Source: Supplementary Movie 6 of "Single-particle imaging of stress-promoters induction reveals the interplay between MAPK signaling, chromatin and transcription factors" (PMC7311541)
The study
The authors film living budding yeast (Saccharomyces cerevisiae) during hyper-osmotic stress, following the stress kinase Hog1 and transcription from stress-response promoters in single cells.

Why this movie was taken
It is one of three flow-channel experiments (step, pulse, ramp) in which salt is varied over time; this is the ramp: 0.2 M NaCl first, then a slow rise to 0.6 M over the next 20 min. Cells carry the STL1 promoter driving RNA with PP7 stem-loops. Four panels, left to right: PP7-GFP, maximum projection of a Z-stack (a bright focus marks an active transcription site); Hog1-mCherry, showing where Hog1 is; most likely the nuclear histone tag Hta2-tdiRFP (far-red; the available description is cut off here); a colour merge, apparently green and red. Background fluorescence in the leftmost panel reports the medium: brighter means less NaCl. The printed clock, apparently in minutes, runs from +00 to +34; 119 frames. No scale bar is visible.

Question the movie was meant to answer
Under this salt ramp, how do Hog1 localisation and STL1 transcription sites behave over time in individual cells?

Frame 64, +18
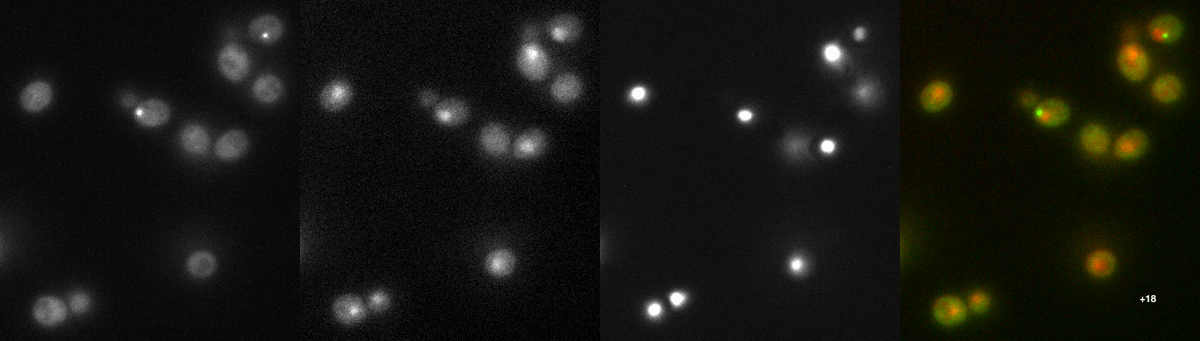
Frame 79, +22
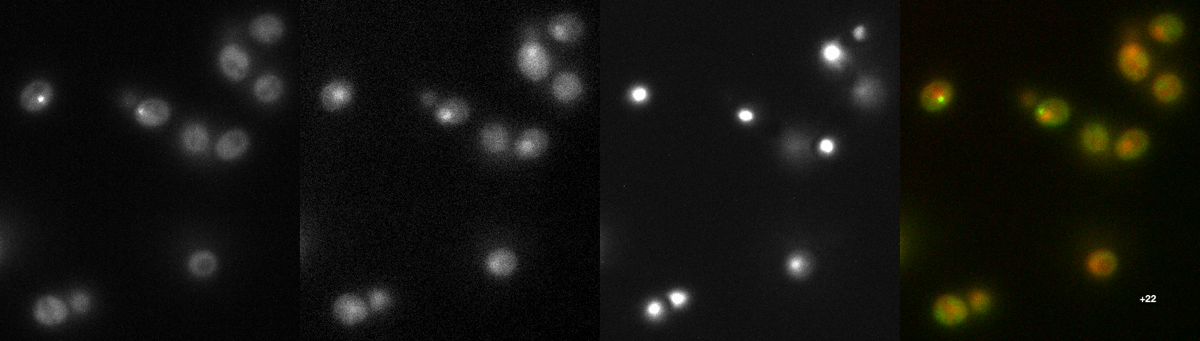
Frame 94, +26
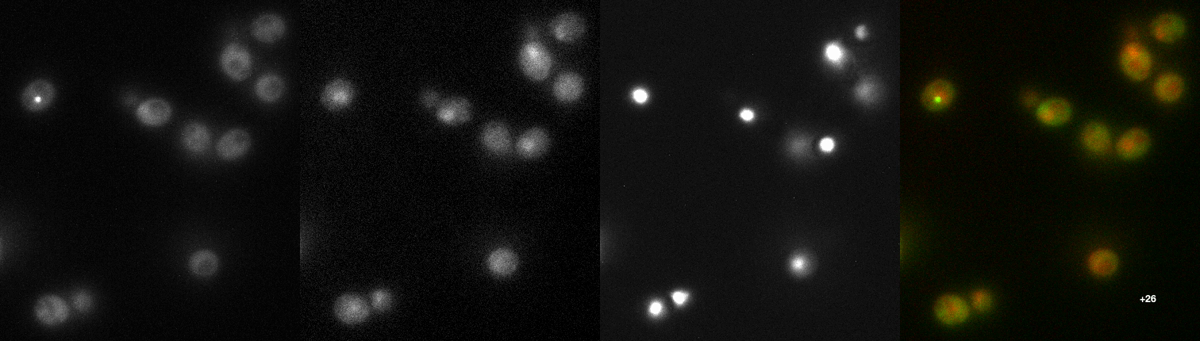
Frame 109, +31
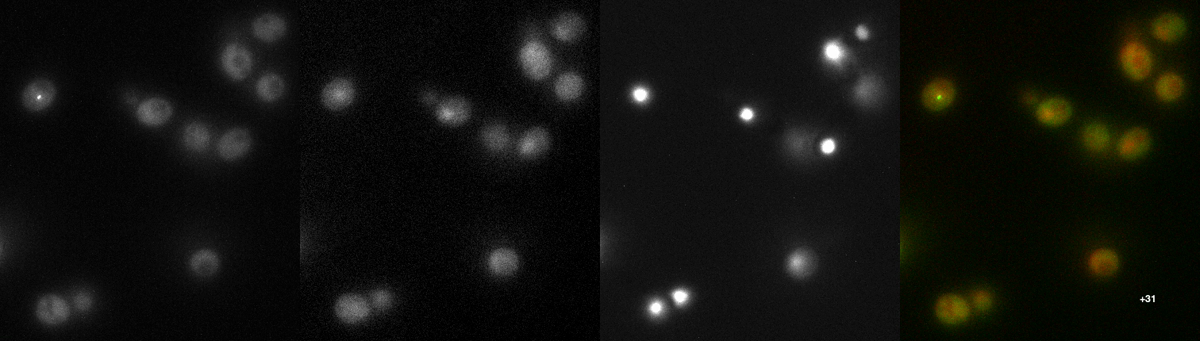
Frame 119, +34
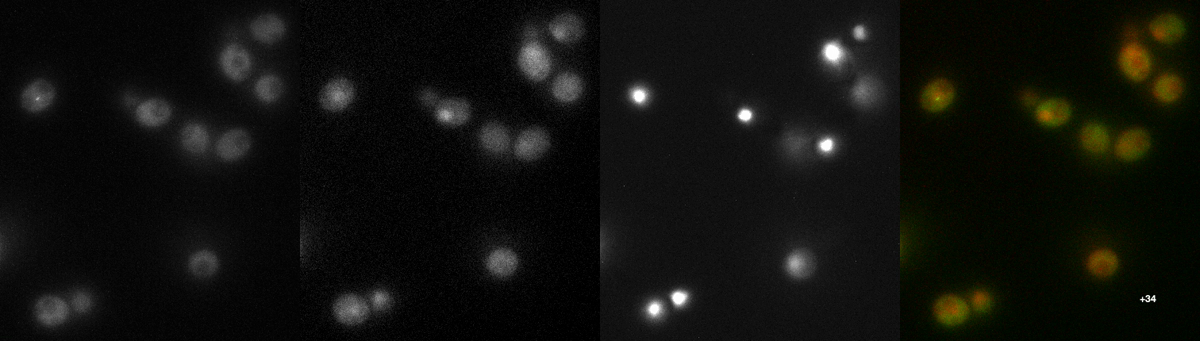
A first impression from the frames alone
Strongest and longest STL1 round begins near the top of the ramp and outlasts it, with only moderate nuclear Hog1. Frames: this cell's PP7-GFP focus is visible at +08 to about +11, nearly absent until about +19, then returns brighter than before. It stays strong to about +29, well after medium fluorescence levels off (+21 to +22), and fades to a faint spot by +34. Its Hog1-mCherry patch is never the strongest and shows no new surge. Inference: the promoter may keep a memory of its first activation, so weak Hog1 suffices to re-fire it. Alternatively the higher salt may cross a second threshold in this cell, or an activator other than bulk nuclear Hog1 (chromatin-bound Hog1 or a transcription factor) may set output. A renewed round this late and this long is not predicted by a simple rule that nuclear Hog1 turns transcription on.

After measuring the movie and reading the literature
Yeast stress gene signal returns under rising salt
In one of four responding yeast cells under slowly rising salt, the visible signal of an active stress gene vanished for about seven minutes and then returned stronger for over fifteen minutes, while the stress kinase stayed in the nucleus; whether the gene was truly off in between could not be tested.

Two limits come first. This is 1 of 4 responding cells in one movie, and I could not show that the gene was off between its two bright periods. The raw Z-stack is not available, and both substitutes I tried failed: nuclear glow does not change once the focus is masked out, and free PP7-GFP, which seemed to recover in the gap, did not recover in either control responder.

What is seen is solid as signal. The isolated cell's STL1 site appears at about +8.7 min, peaks at +10.5, and is below detection in all 20 frames 46-65. It returns at about +19, peaks near +25 and is still there at +34. The run below threshold lasts 24 frames, 7.0 min; the other three responders never lose theirs for more than 1.2 min until it ends. The second round's integrated signal is about nine times the first, although the first may be defocused and the second is clipped. 'Longest' is not established: the central cell flickers on for 19 min.

The Hog1 part of the account is half right. There is no sharp surge private to this cell. But Hog1 is not weak: its nuclear ratio stays above pre-stress throughout and rises from 0.86 to 1.13 of its neighbours' mean, second of seven in the late round. A memory that lets weak Hog1 suffice is therefore not needed, and is untested.

My preferred reading, at about 50%, is that Hog1 permits but does not dictate transcription, and the promoter stopped and restarted by chance while the ramp held Hog1 in the nucleus. That cause is inferred. A locus hidden from the shallow stack remains a serious rival (27%). One step-movie cell also argues against tying late signal to the ramp: its focus lasts to about +29 at constant salt, with Hog1 mostly back out of the nucleus.

The authors already report most of the frame: Hog1 required but not sufficient, ramp End Times to about 33 min uncorrelated with Hog1 adaptation (Fig. 6f), and two-peak traces in about 15% of responders at 0.2 M (Fig. 5). They show no peak analysis of the ramp, and their first-to-last measure would merge such rounds. No second round after a gap of minutes was found in about 29 cells of three other movies. In PMC6627694, 18% of cells responded more strongly to a second stress, but hours apart.

So: a real, single-cell, late return of signal, an extreme case of a known kind.

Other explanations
1. Hidden locus, outside the +-1.2 um stack in the gap (about 27%). For: shallow stack; two ramp cells lose foci frame to frame, too fast for transcription, so loss from view happens; round 1 looks defocused. Against: those losses last at most 1.2 min, this one 7 min. Tests that do NOT exclude it: nuclear PP7-GFP glow fell in the gap (1.43 to 1.18 to 1.61), but that aperture included the focus; with the focus masked it is 1.20, 1.16, 1.10, 1.08, i.e. no change, and the central cell's glow stays high (1.35) after its focus has ended. Free GFP relative to neighbours recovered in the gap (0.96, 1.02, 0.86), but neither control responder recovered after its own round ('top' 0.89 to 0.91, 'mid' 0.94 to 0.95), so this is not a valid on/off gauge.
2. Second salt threshold or relative Hog1 rise (about 14%). For: relative ratio 0.86 to 1.13. Against: gradual, already rising in the gap, no private step before +19, absent response in other cells. Not separable in one cell.
3. Promoter memory that makes weak Hog1 enough (about 4%). Hog1 is not weak here; the one ramp cell with a long watched interval after its first round ('mid', 22 min) did not re-fire.
4. Artefact: bleaching, scaling, dust, GFP bleed into red (about 3%). Raw and normalised flux agree; red excess at the focus scatters around zero (-25 to +24).
Remainder unassigned.

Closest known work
PMC7311541 (source, opened) is the nearest. Same: reporter, ramp, two-peak pSTL1 traces, a larger second peak in an example, late ramp End Times, Hog1 necessary but not sufficient. Left as new: one ramp cell whose visible signal is lost for about 7 min and returns at +19 far larger.
PMC6627694 (passages read): pSTL1 protein reporter, two 8-min stresses 4 h apart; 55 +- 11% of cells weaker, 18 +- 7% stronger the second time. Same: a minority respond more strongly second time. Differs: separate stresses, protein readout, hours; its memory is mostly a reduction.
PMC2831999 (passages read): model, citing Muzzey et al., that Hog1 does not perfectly adapt to a ramp. Same: accounts for sustained Hog1. Differs: no transcription data.
PMC3580498, PMC3429927: seen only as search abstracts, background. Ten searches run or nearly so found nothing closer in the open literature; key subscription papers were outside reach.

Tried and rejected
Nuclear-glow test for a hidden locus: withdrawn, it failed with the focus masked and in the central cell. Free-GFP depletion test: withdrawn, 0 of 2 control responders recovered. Peak finder imitating the paper's rules on the ramp: finds 2 peaks in the late cell (+11.3, +25.3), but also 5 in the central and 4 in the 'top' cell, where it is counting frame-to-frame focus flicker, so it is not usable for counting rounds here. Flicker correlation as proof of common Z jitter: inconclusive (-0.25 to 0.73). Bleaching or display scaling, red bleed-through, a private Hog1 surge just before +19: tested, not supported. Red channel refreshes every third frame, so 40 unique frames were used. Hog1 ratios failed for two out-of-focus cells ('ring', 'midL'), excluded. Source Data file not available to the tools.

